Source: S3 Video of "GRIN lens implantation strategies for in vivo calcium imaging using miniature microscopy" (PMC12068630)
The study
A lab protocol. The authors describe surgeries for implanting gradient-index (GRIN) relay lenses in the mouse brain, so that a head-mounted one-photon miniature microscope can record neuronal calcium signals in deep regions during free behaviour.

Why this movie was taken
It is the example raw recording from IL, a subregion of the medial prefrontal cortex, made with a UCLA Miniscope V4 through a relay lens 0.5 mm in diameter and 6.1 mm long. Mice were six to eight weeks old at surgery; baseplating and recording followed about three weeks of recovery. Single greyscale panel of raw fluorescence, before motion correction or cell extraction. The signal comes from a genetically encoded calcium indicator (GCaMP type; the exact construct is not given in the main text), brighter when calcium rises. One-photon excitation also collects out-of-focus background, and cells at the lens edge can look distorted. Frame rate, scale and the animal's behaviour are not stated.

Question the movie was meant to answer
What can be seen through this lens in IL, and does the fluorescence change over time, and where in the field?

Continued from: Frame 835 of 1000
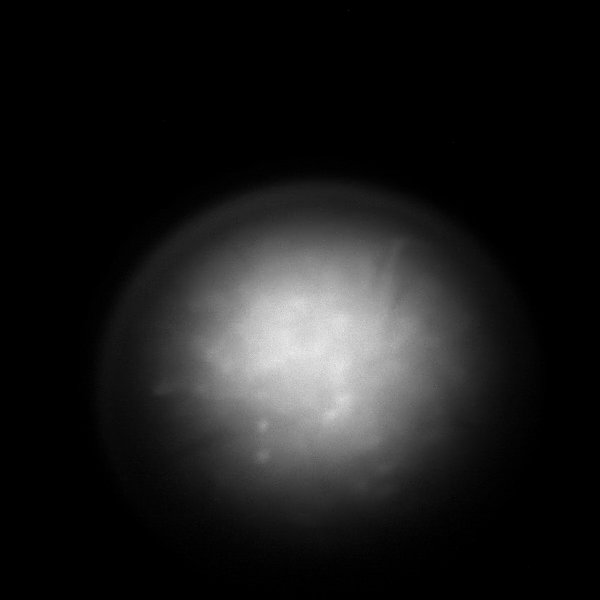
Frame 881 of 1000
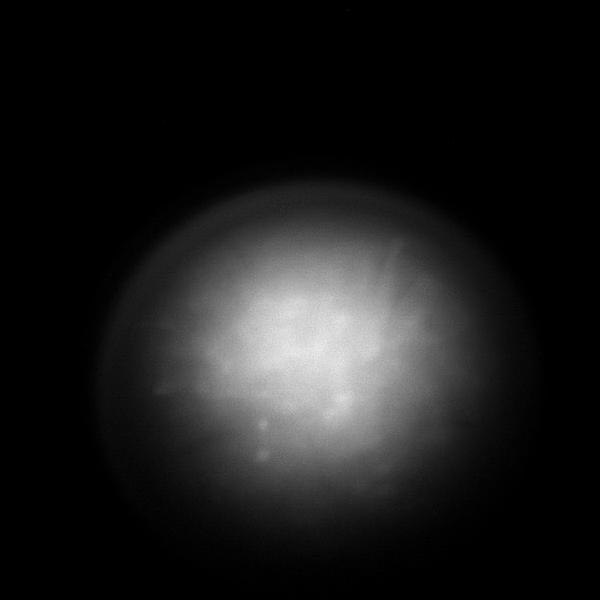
The infralimbic neuron beside the brightest off-centre cell begins to wind down its transient. Its compact spot holds through the early part of the interval, then loses contrast to about two thirds of its peak signal by the end, as expected if spiking has slowed and calcium clearance exceeds entry. The rise and fall support real activity there. The bright neighbour and lower pair stay distinct, so general defocus is unlikely to be the cause.

Activity starts on the flank of the glow opposite the lower pair, where a broad patch emerges about midway and strengthens to the end. A cell rose and decayed at this same site around frame 309, so this is probably its second bout; the soft outline still allows several overlapping out-of-focus sources.

The marginal patch beyond the pair is brightest before midway, then starts to dim, which fits a transient. A fine streak near the same margin brightens strongly as it does so. The patches beyond the bright cell go on fading. Such unlike trends among marginal structures point to separate calcium signals rather than one change of focus.

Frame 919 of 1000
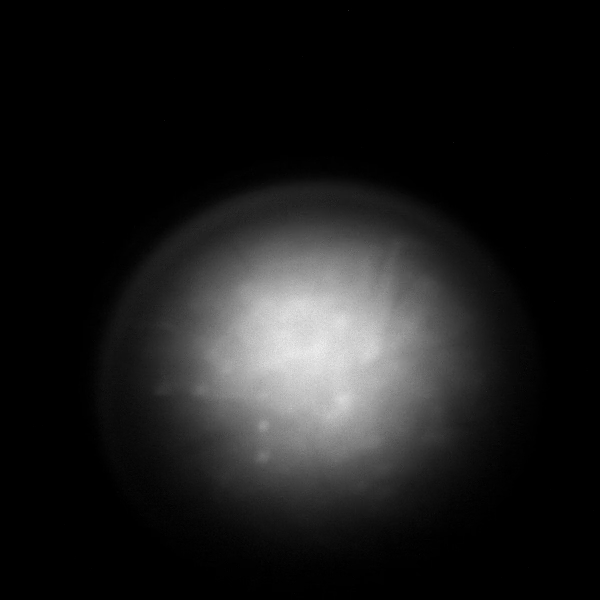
An infralimbic neuron at the edge of the glow, between the lower pair and the lens margin, probably starts a stronger bout. Its compact spot, which had carried only weak signals before, is lost in the haze at first, emerges before midway and is clear to the end, as expected if spiking is letting calcium in faster than it is cleared. A patch farther toward the margin fades slowly and the lower pair changes little, so a general gain in light or sharpness would not easily explain this onset.

The compact source beside the brightest off-centre cell weakens to a diffuse extension. Somewhat less than half of its signal remains, so calcium clearance there is well advanced but not complete, while the bright neighbour stays distinct.

On the flank opposite the pair, the broad patch that began rising last interval peaks and remains strong, suggesting continued firing or slow clearance; its soft outline still prevents assigning it to one soma. A spot at the upper edge of the glow begins to rise as well.

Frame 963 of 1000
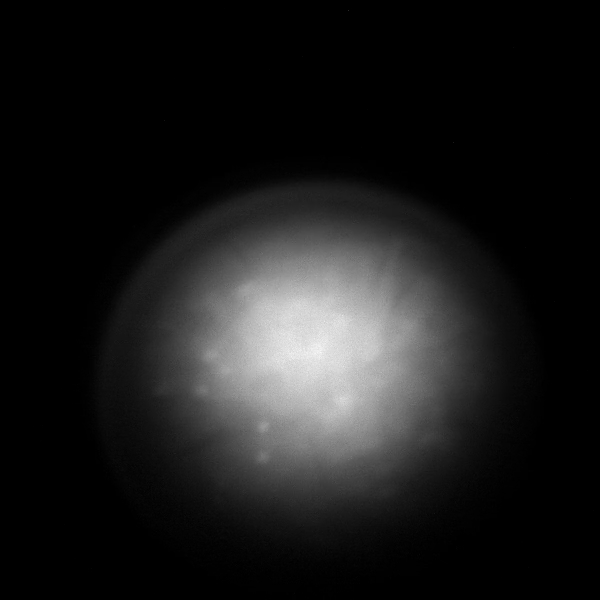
Infralimbic activity weakens on the flank opposite the lower pair and grows at several other sites. The broad patch on that flank eases through the interval and becomes harder to separate from the haze, with more than half of its signal left, a fall that fits slowing spikes and calcium clearance. Meanwhile a spot at the upper edge of the glow, faint at first, strengthens to the end, probably as repeated spikes add calcium faster than it is cleared. A small central patch also brightens a little, but the dense haze there prevents its assignment to one soma.

On the lower pair's side, two adjoining flank sources turn from diffuse patches into distinct spots. The outer one lies where a cell rose and fell earlier, so a repeat bout is likely; the inner one sits slightly off its former partner, whose own site goes on dimming, so a third cell may be involved. The spot between the pair and the margin strengthens further. The lower pair itself does not gain contrast, so focus is unlikely to cause these rises.

Brief dimmings after midway are shared by the glow and bright cells and reverse, again not evidence of silencing.

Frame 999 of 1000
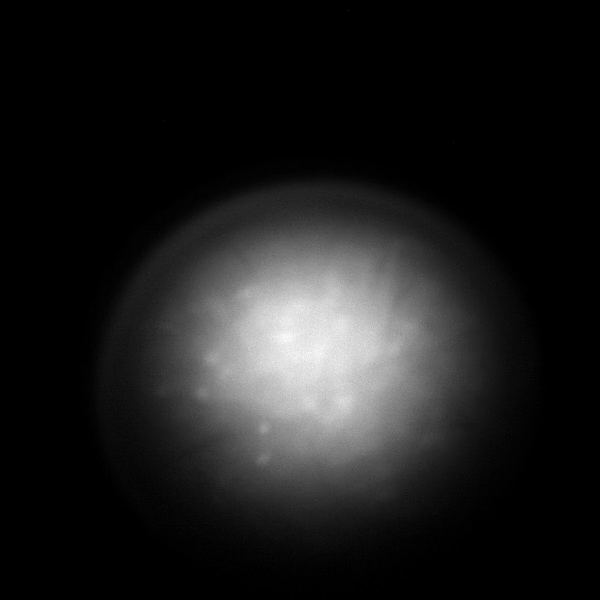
Three more infralimbic neurons probably become active as the recording ends. One lies within the central glow, toward its upper edge. Its soma is lost in the haze at first, emerges before midway, then brightens quickly into one of the strongest spots. Another, beside the brightest off-centre cell on the side facing the lower pair, rises over the same frames at a site that had a weaker bout near frame 800, so this is probably a repeat. A third rises on the flank opposite the pair, where a cell was active before. Spike-driven calcium entry fits all three, but their decay falls outside the recording.

The whole field also brightens by a few per cent over the last frames, unevenly, while all the cells drift slightly together. The lower pair shares in this without gaining contrast, so light or movement probably contributes to the stronger glow and neuropil activity cannot be inferred from it. The new somata gain contrast against their own surroundings, which that change does not explain. The two flank sources soften slightly but remain visible.

Over the whole movie, tissue beneath this lens shows local, staggered calcium signals in both the centre and the flanks. Dense haze and movement still limit assigning them to single neurons.

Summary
Infralimbic neurons report their firing through calcium: spikes open voltage-gated channels, the indicator binds the incoming calcium and brightens, and pumps and exchangers then clear it. Activity passed between cells rather than rising everywhere at once. A small cell beside the brightest off-centre one rose from about frame 40 to 83 and was at half its peak by 165. A soma at the upper edge of the glow climbed from about 180 to a peak near 250, then decayed slowly over hundreds of frames without a plateau. A cell beside the lower pair fired twice, peaking near 187 and 405. A central cell climbed from about 200 to 365 and faded by about 570. A flank source brightened from about 433, and a soma above the lower pair rose from about 477 to 553 and then decayed. Later bouts arose on the flank (677–743), beside the brightest cell (740–823) and at several sites from about 857 to 999. The lower pair and brightest cell stayed visible throughout. Abrupt field-wide brightenings (frames 65–82, 167–188, 339–352, 787–806) and brief dimmings were shared by the lower pair; the larger ones also reached the lens rim. They are changes in light or detection, not population activity. Frame rate is not stated, so durations in seconds are unknown.

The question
The movie answers the question partly. Through this lens the infralimbic cortex shows a dense central glow, roughly two dozen sites whose local contrast clearly changes, many of them probably somata, and streaks near the margin that may be processes. Fluorescence does change over time, in both the centre and the flanks. The clearest cases are the upper-edge soma (absent at frame 1, strongest near 250, about a third of peak at 489), the soma above the lower pair (absent until about 477, strong at 553) and the cell beside the pair with two bouts. The lower pair keeps almost constant contrast and width, so neither focus nor light explains these local signals. The glow itself follows the field-wide light steps and cannot be read as neuropil activity. Haze and overlap still prevent firm cell counts. Spiking is inferred, not measured.

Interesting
1. The lower pair barely changes: beyond a slow early dimming of the lower cell, its signal follows the light steps. These cells could be quiet with high resting indicator signal, tonically active, or unhealthy from overexpression. The steadiness is fairly certain, its cause is not. Histology for indicator in the nucleus and for interneuron markers, plus a stimulus that drives infralimbic firing, would help separate these.

2. Several sites fire repeatedly. The flank site is decaying at frame 1 and rises again to peaks near 557, 743 and 983; the cell beside the pair and one on the opposite flank each have two bouts. An inner flank partner rose with the second of the flank peaks, but in the last one its own site kept dimming, so the two are probably separate sources. I am fairly sure of the recurrence and less sure of cell identity. Motion correction, source extraction and two-photon imaging would test both.

3. Most signals climb over about 25–65 frames (150 for the central cell) and then decay smoothly with time constants of roughly 80–230 frames. Recordings from prelimbic and dorsal peduncular cortex in the same study look similarly slow, so this is not special to infralimbic cells. Slow indicator kinetics, strong calcium buffering or long spike bursts could each contribute. I am confident of the time courses, not their cause. Known frame timing, a faster indicator and electrical recording, aligned to behaviour, would distinguish them.

